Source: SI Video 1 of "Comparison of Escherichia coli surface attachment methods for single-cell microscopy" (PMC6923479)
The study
The authors immobilise E. coli on cover glasses with different coatings (poly-L-lysine applied in three ways, PEI, Cell-Tak, APTES) or on an agarose gel pad, and compare growth rate, cell size, internal pH and attachment quality.

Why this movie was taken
It is the time lapse for the APTES coating; the other videos show the other surfaces. Strain EK03 (MG1655 with a sticky-flagella mutation and a pHluorin plasmid) is filmed in phase contrast with a 100x objective, so cells are dark with a white halo; no fluorescence is shown. Cells were grown at 37 °C, then imaged at 23 °C in a flow chamber with fresh medium (4 µl/min; apparently MM9, as LB was used only on the gel pad). Single panel; one image every 5 min, 121 frames, 10 h in total. No clock or scale bar is visible in the supplied frames. A red circle is drawn at upper left; the text does not explain it.

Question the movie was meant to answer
What do individual cells do over time on an APTES-coated surface?

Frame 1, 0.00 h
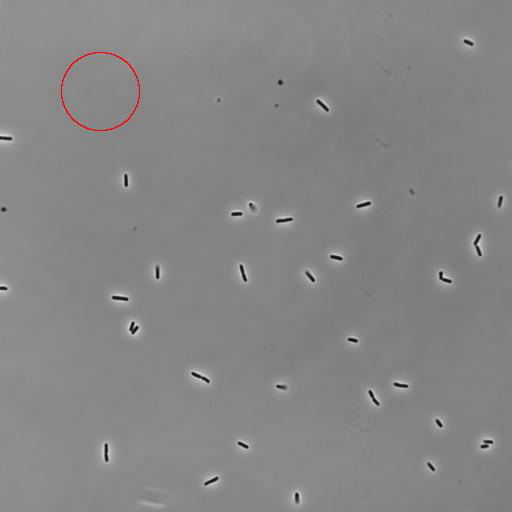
These *E. coli* are rod-shaped, Gram-negative cells that grow by inserting new peptidoglycan along their side walls, then divide when an FtsZ-based ring at midcell builds a septum. APTES covers the glass in amines that are largely protonated near neutral pH, so the negatively charged outer membrane should bind electrostatically, and the mutant's sticky flagella probably add further tethers. The experiment asks whether cells held this way can keep elongating, dividing and staying put under flow at 23 °C, where growth should be considerably slower than at 37 °C. The pHluorin they carry is not read out here.

At the start, about thirty cells are scattered sparsely, mostly singly, so each has space to found its own lineage. They are evidently at different cell-cycle stages: some rods are short, others about twice as long, and several are pinched or bent at midcell, consistent with late division. The V-shaped and side-by-side pairs may be recently separated sisters. Most cells are uniformly dark, as expected for intact, dense cytoplasm, and lie flat along their whole length. A few fade out of focus at one end, suggesting that they are held by one pole and tilt into the medium. Growth and long-term adhesion cannot be judged from one frame.

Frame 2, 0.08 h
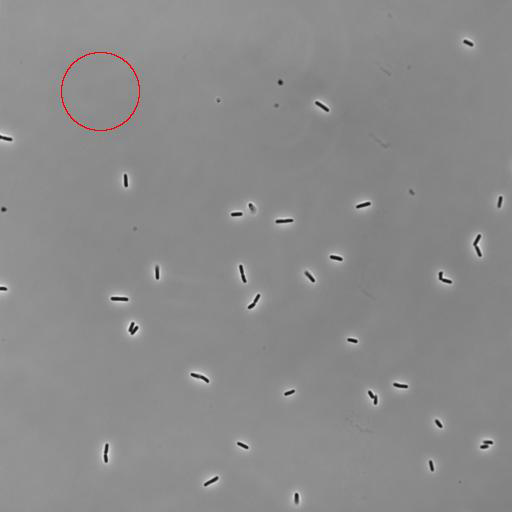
Surface attachment is still in progress. A bent, deeply constricted pair now lies on previously empty glass near the centre, most likely caught from the flowing medium because it is too large to have grown there in five minutes. Below it, a cell that was tilted out of focus now lies flat a short distance away with a new orientation. It probably pivoted or slid until its whole side wall touched the amines, although detachment and replacement by another cell cannot be excluded.

Division also continues. At lower right, a constricted rod has become two short cells at a sharp angle, consistent with the last septal wall being cut by amidases and the daughters snapping apart or swinging on their tethers. Two other long rods show clearer midcell constrictions, consistent with advancing septation. Most cells keep their positions, though a few rotate slightly, so binding is firm but not rigid everywhere. Any elongation is too small to measure reliably yet.

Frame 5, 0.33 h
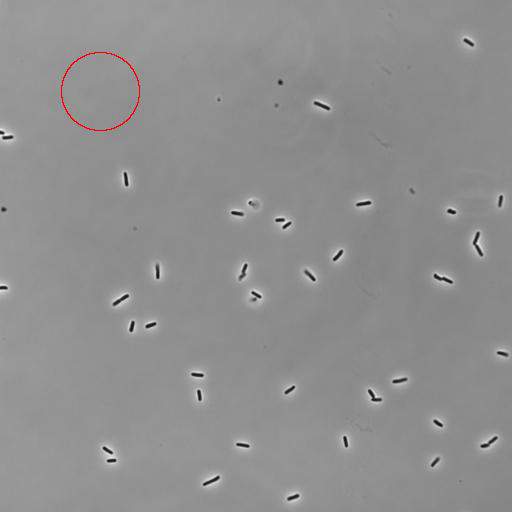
Cells that were already deeply constricted are now finishing separation, and the daughters prove only loosely anchored. The pinched rods at lower left and left of centre split within five minutes, the long rod above centre becomes two short cells, and the side-by-side sisters move apart. This cluster probably reflects septa begun before or just after the shift from 37 °C, with amidases cutting the last shared wall.

Sisters then keep changing angle: the lower-left pair goes from parallel to L-shaped to oblique, and the left-of-centre pair swings together and apart again. Some undivided cells also reorient sharply. Tethering through a sticky flagellum, with the motor or Brownian motion turning the body, would explain this, but five-minute sampling cannot separate them. Two central daughters blur out of focus, probably held by one pole.

One short cell right of centre has gone, while others appear on bare glass, so cells both detach and land. My earlier "firm" binding was too strong.

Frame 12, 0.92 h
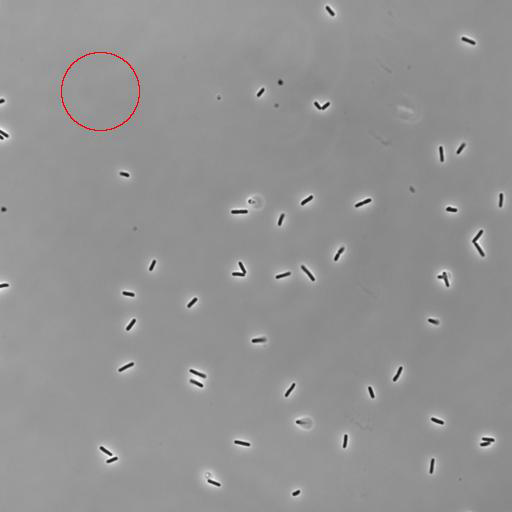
Growth is now visible: cells that stay put, such as the upper-right single cell, the V-shaped pair on the right and the upper cell of the lower-left pair, have lengthened by roughly a fifth to two fifths since they were first seen. Side-wall synthesis therefore continues at 23 °C, although tilt makes some lengths unreliable. Septation also advances. Two rods right of centre now pinch at midcell, and the long upper-central rod, pinched but still whole at 0.75 h, becomes two angled daughters by 0.83 h.

Division also appears to weaken anchorage. Three rods (two at left, one at the bottom edge) are each replaced by a single short cell at nearly the same spot. One sister probably kept the tether while the other was carried away, though replacement by a newcomer is possible. Some daughters may inherit few surface bonds, since new wall and septal poles have not yet contacted the amines.

Other cells land, and some stay only briefly: one at the edge of the marked circle from 0.58 to 0.67 h is gone by 0.75 h. Cell number therefore reflects division, loss and recruitment together. So far the gains win, with attached cells and pairs rising from about 32 at the start to about 45.

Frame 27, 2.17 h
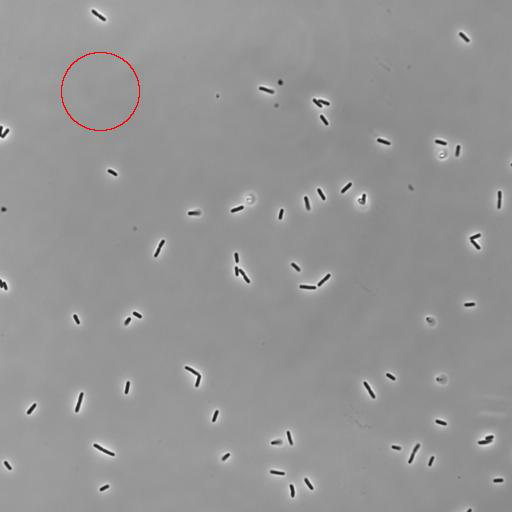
Growth, division and landing now outpace loss: attached cells and pairs rise from about 45 to almost 60, nearly twice the starting number, even though many lineages do not keep both daughters. The cells that stay traceable, at the right edge, upper centre and in the lower-left pair, have lengthened by about 30–50% or more in 1.25 h. This suggests length doubling in roughly 2–3 h, with some cells faster or slower, so the rise since the start is about what growth alone could supply.

Retention after division varies. The long central rod turns, elongates, pinches and separates by 1.58 h; its daughters stay close, swinging from offset to a V to a wide angle, as if held near one pole. The upper-right cell divides by 1.33 h into two short daughters, only one of which remains by 1.75 h. This supports the earlier inference of division-linked loss. The right-hand V loses length in both arms by 1.67 h, consistent with each cell dividing and shedding a daughter. The nearby T-shaped pair elongates, breaks into three short cells, then vanishes.

Several left-side cells also go by 1.17 h without visible division, while others land, so weak anchoring itself drives turnover.

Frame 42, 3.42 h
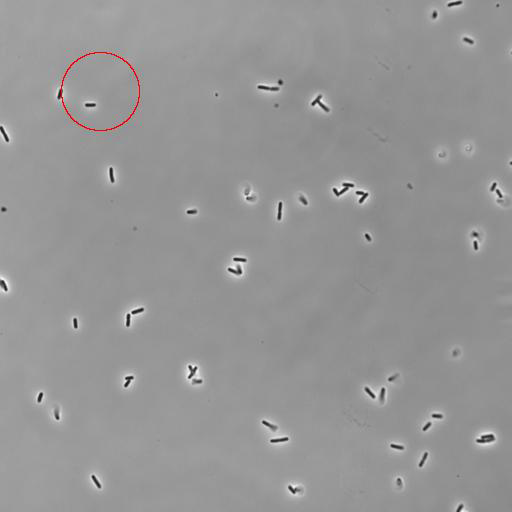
Losses now overtake births and landings: the attached population stops rising and slips from almost 60 cells and pairs to the low 50s, although growth and division continue. The short central cell stays put and lengthens by about 60%, while the upper-central rod lengthens by about a third and pinches at midcell. Wall synthesis is therefore sustained, and my 2–3 h doubling estimate may be slightly slow for some cells.

Loss still often follows division. A cell below the upper-central pair elongates, constricts by 3.00 h and separates by 3.17 h; of the short cells then present, only a T-shaped pair remains at 3.42 h. The right-hand V's arms lengthen, then leave one short in-focus cell and one blurred companion. The central V folds parallel by 2.33 h with one arm pinched; five minutes later a half-length cell and a blurred body remain, and the short cell stays to about 2.6 h. Here too a rod probably divided while its progeny were being lost.

Retention is better right of centre, where a rod bends, divides and joins a small cluster. In the marked circle, a cell that landed at its rim pinches and divides at 2.83 h. By 2.92 h one half is gone from the rim and an equally short cell lies nearby, so this new resident is probably the released sister caught again, though a newcomer is possible.

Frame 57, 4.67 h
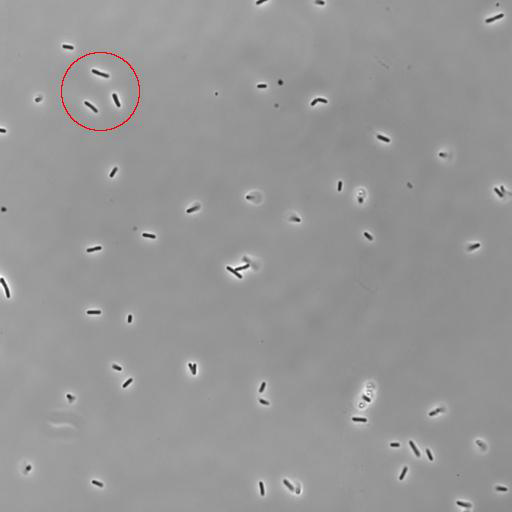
Division keeps producing cells, but the surface still often keeps only one daughter. The pinched upper-central rod holds its place to 4.25 h, yet by 4.50 h only one short half remains. Two rods on the left likewise persist and are then replaced at the same spots by single short cells by 4.25 h. Repeated halving in place makes daughter release likelier than chance replacement.

The right-of-centre cluster, which I called better retained, shrinks between 4.08 and 4.50 h, so that retention was temporary. In the central trio, the upper rod lengthens and kinks, then gives way to blurred cells by 4.67 h, probably daughters tilting after separation. Ring-like cells at lower right are probably standing upright on one pole, leaving few bonds to resist flow.

Recruitment partly offsets loss: in the circle, the resident lengthens by roughly half while turning, and two cells settle beside it. The first lands on bare glass by 4.00 h. The second appears just after a long cell on the rim lifts away at 4.50 h, so it may be that cell caught again. Faint parallel streaks, probably cells carried past by the flow, suggest a supply. Total attached number stays near 50.

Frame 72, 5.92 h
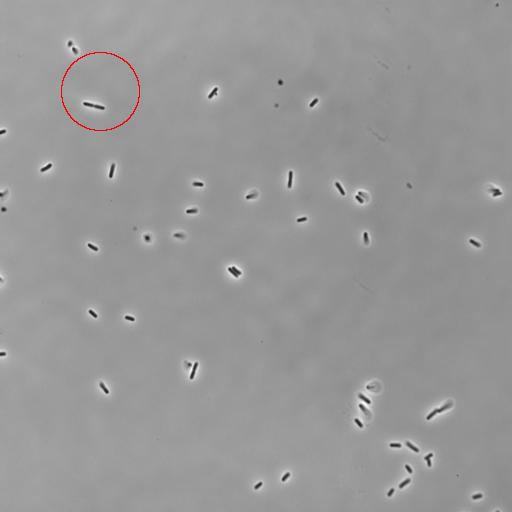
Loss now closely follows division: about five rods halve in place, and each usually leaves one short daughter. At the left, a rod gives way at 4.83 h to a short cell beside a ring-like one, probably its sister standing on a pole; by 4.92 h only the short cell remains. This fits the idea that a new daughter with few surface bonds tips up before the flow removes it. Nearby, a rod pinches by 5.08 h and is a single short cell by 5.33 h.

Loss is not universal. The lower-right group gains cells as its members divide and stay close, and some upright cells in the adjacent column probably lie down by 5.50 h, so weak polar attachment can recover.

In the circle, the two recent arrivals leave by 5.08 h without visible division, while the resident lengthens by roughly a third and begins constricting at midcell. Wall synthesis therefore continues, yet attached cells and pairs fall from about 50 to the low 40s, so losses now exceed births and landings.

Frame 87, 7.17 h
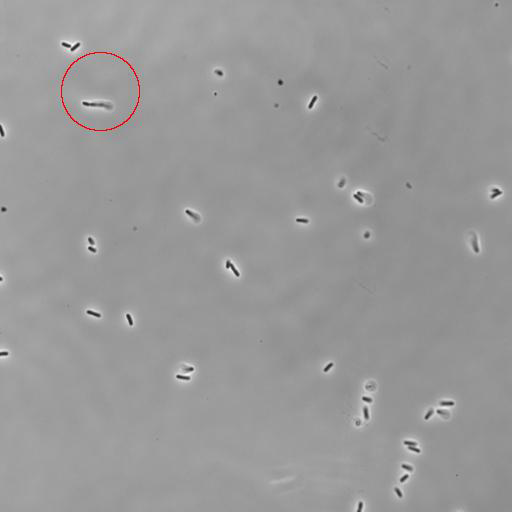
The marked resident begins new septa before its first one has parted. It stays pinched at midcell and nearly straight to 6.83 h, while weaker constrictions appear partway along each half. At 6.92 h it bends at the far one, not at midcell, and by 7.17 h the far end has tilted out of focus while the rest lies flat. The cell is thus probably becoming a short chain, with a young septum or weak wall zone acting as a hinge and the end with fewest surface bonds free to lift. No part separates.

Elsewhere, a pinched rod above centre leaves one short, blurred cell by 7.00 h, and two pinched rods right of centre each become a single compact cell, probably a daughter standing on its pole. On the left, a pivoting rod pinches at 6.75 h, then vanishes, so both halves can be lost. A neighbour still divides into two retained daughters by 7.17 h.

Several cells left of centre also go by 6.17 h, most without visible division. Attached cells and pairs fall further, from the low 40s to about 35, almost back to the starting number.

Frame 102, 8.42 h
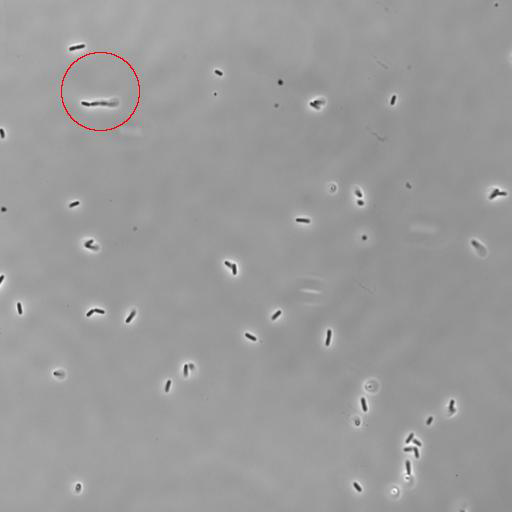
The marked resident has still not separated: its four or so segments remain joined, one end stays out of focus, and the whole body lengthens by roughly a quarter. Growth continues while the septal walls are probably cut slowly. The lifted end has stayed on for over an hour, so tilting does not by itself lead to loss. A ring-like cell at lower right also persists throughout, so polar tethers can last.

Where septa do finish, outcomes differ. The parallel pair at lower right becomes four short cells by 8.17 h, all retained. A left-side rod instead bends at midcell from 8.00 h, straightens at 8.33 h and bends again by 8.42 h, as if its halves are still joined by a flexible septum. By contrast, a cell that lands below the circle by 7.33 h elongates, kinks and is one short cell by 8.42 h, probably a lone daughter. Above the circle, one of two sisters leaves by 7.83 h and the other grows on.

New cells also settle at the centre, some only briefly, and attached cells and pairs recover slightly, from about 35 to about 40.

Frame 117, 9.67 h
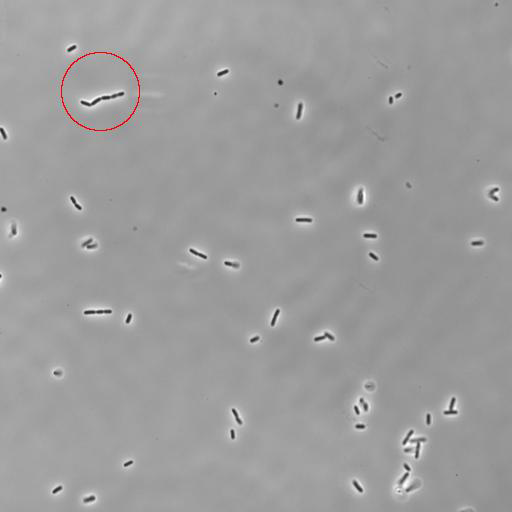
Growth now outpaces final cell separation in some lineages. The marked resident lengthens by roughly a quarter and its tilted end lies flat by 9.08 h, revealing a jointed chain of about four cells. Since 3.42 h it has lengthened about fourfold, two doublings, without parting. The left-side bent rod straightens by 8.83 h, then lengthens with new constrictions, so its halves are indeed still joined. Slow amidase cutting would explain this, and chains may gain anchorage because several cells share tethers.

Upright posture can be an early stage of binding as well as a prelude to loss. A new arrival left of the central V stands on a pole at 8.75–8.92 h, then lies flat. Near upper centre, a pair loses one member by 8.83 h; the flat cell that remains is replaced at 9.17 h by an upright cell almost on the same spot, which lies down by 9.50 h. This is probably one cell rising and settling again, though a newcomer cannot be excluded.

Division-linked loss continues: a central rod, whole at 9.25 h, becomes two short cells by 9.50 h, but only one remains at 9.67 h. The rod to its right instead divides by 8.83 h and keeps both daughters. Attached numbers rise modestly, from about 40 to the mid 40s.

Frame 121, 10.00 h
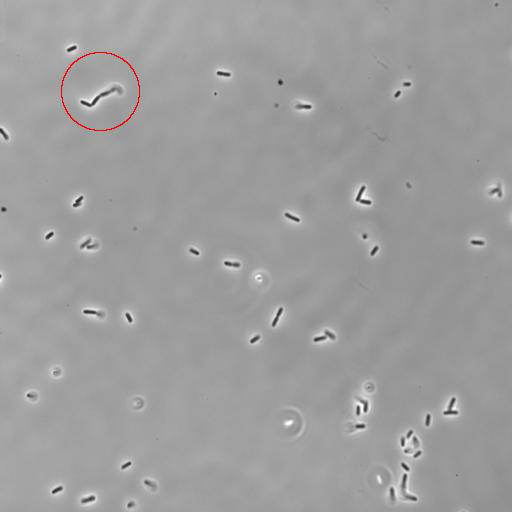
Joining cells into chains protects them only partly. The three-cell chain on the left loses one cell by 9.75 h, and its free end tilts out of focus by 10.00 h. The marked chain stays attached, but its far end curls from 9.75 h and then lifts. End cells can therefore still lift or break away, so shared tethers do not secure every member.

Division-linked loss also persists: a pinched rod left of centre is one short cell by 9.83 h. In the lower-right group, by contrast, long rods give way to several short cells that mostly stay. Right of centre, a flat cell rises onto one pole, partly lies down at 9.92 h and rises again, so posture is reversible. Several ring-like cells appear by 10.00 h, probably newcomers not yet lying flat.

After 10 h, attached cells number about one and a half times those at the start, below the near-doubling reached at about 2 h and far below the tenfold or more expected from a doubling time of 2.5–3 h. Growth is sustained, but APTES retains progeny poorly.

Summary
*E. coli* cells held on amine-coated glass kept elongating by side-wall synthesis and dividing by septation for 10 h at 23 °C, but the surface retained their progeny poorly. Traceable cells doubled in length in about 2–3 h, perhaps slowing slightly with time. Attached cells and pairs rose from about 32 at the start to almost 60 by 2 h, as constricted cells separated, growth continued and newcomers landed. Losses then won: numbers fell to about 35 by 7.2 h and recovered only to about 45 by 10 h. Rods often halved in place and left one short daughter (clearest at 4.25–5.33 h), while other cells left without visible division. Weak tethering probably explains why cells pivoted, tilted and stood on one pole. Electrostatic bonds and sticky flagella are the likely tethers, but neither is visible here. From about 7 h some lineages formed chains, including the marked one.

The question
On APTES, individual cells grow and divide, but many pivot, tilt, move or leave, and others arrive from the medium. The movie answers this clearly in qualitative terms. Growth shows between 0 and 0.92 h; loss after division at 4.25–5.33 h and 9.50–9.67 h; arrival and departure in the circle, which is empty at 0.92 h, holds three cells at 4.67 h and one constricted resident at 7.17 h. Retained clusters at lower right at 10.00 h show that loss is not universal. It answers only partly how often each fate occurs, because five-minute sampling can confuse replacement with retention. Alone it cannot rank APTES against other coatings or reveal internal pH. In two companion movies on other coatings (apparently poly-L-lysine), attached cells build up throughout, more than tenfold by 10 h, mostly in colonies, so the failure to accumulate here is not inherent to the strain or chamber.

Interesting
1. Often only one daughter stays. Anchorage may be inherited unequally: in other work on *E. coli* under flow, the old pole tends to be held more strongly than the new one [PMC11263347]. I am fairly confident of the pattern, less of the cause here. Faster imaging with old-pole and flagellar labels, scoring which sister leaves, would test it.

2. The marked cell, constricted at midcell from about 5.2 h, gains further constrictions by 7 h and is a jointed chain of about four by 9.08 h, still attached at 10.00 h. It lengthens fourfold between 3.42 and 9.67 h. New septa apparently start before the first is cut, through slow amidases or a surface effect. I am moderately confident of the chain, but phase contrast cannot prove separate cytoplasms. A membrane dye, FtsZ and amidase reporters, and the same strain in suspension would test this.

3. Cells stand on one pole and sometimes lie down again (8.75–9.92 h), so posture may be a reversible stage of binding. I am fairly confident of the posture; a flagellar tether is a guess. Comparing flagella-less and paralysed-motor mutants at several flow rates, with 3D imaging, would test it.

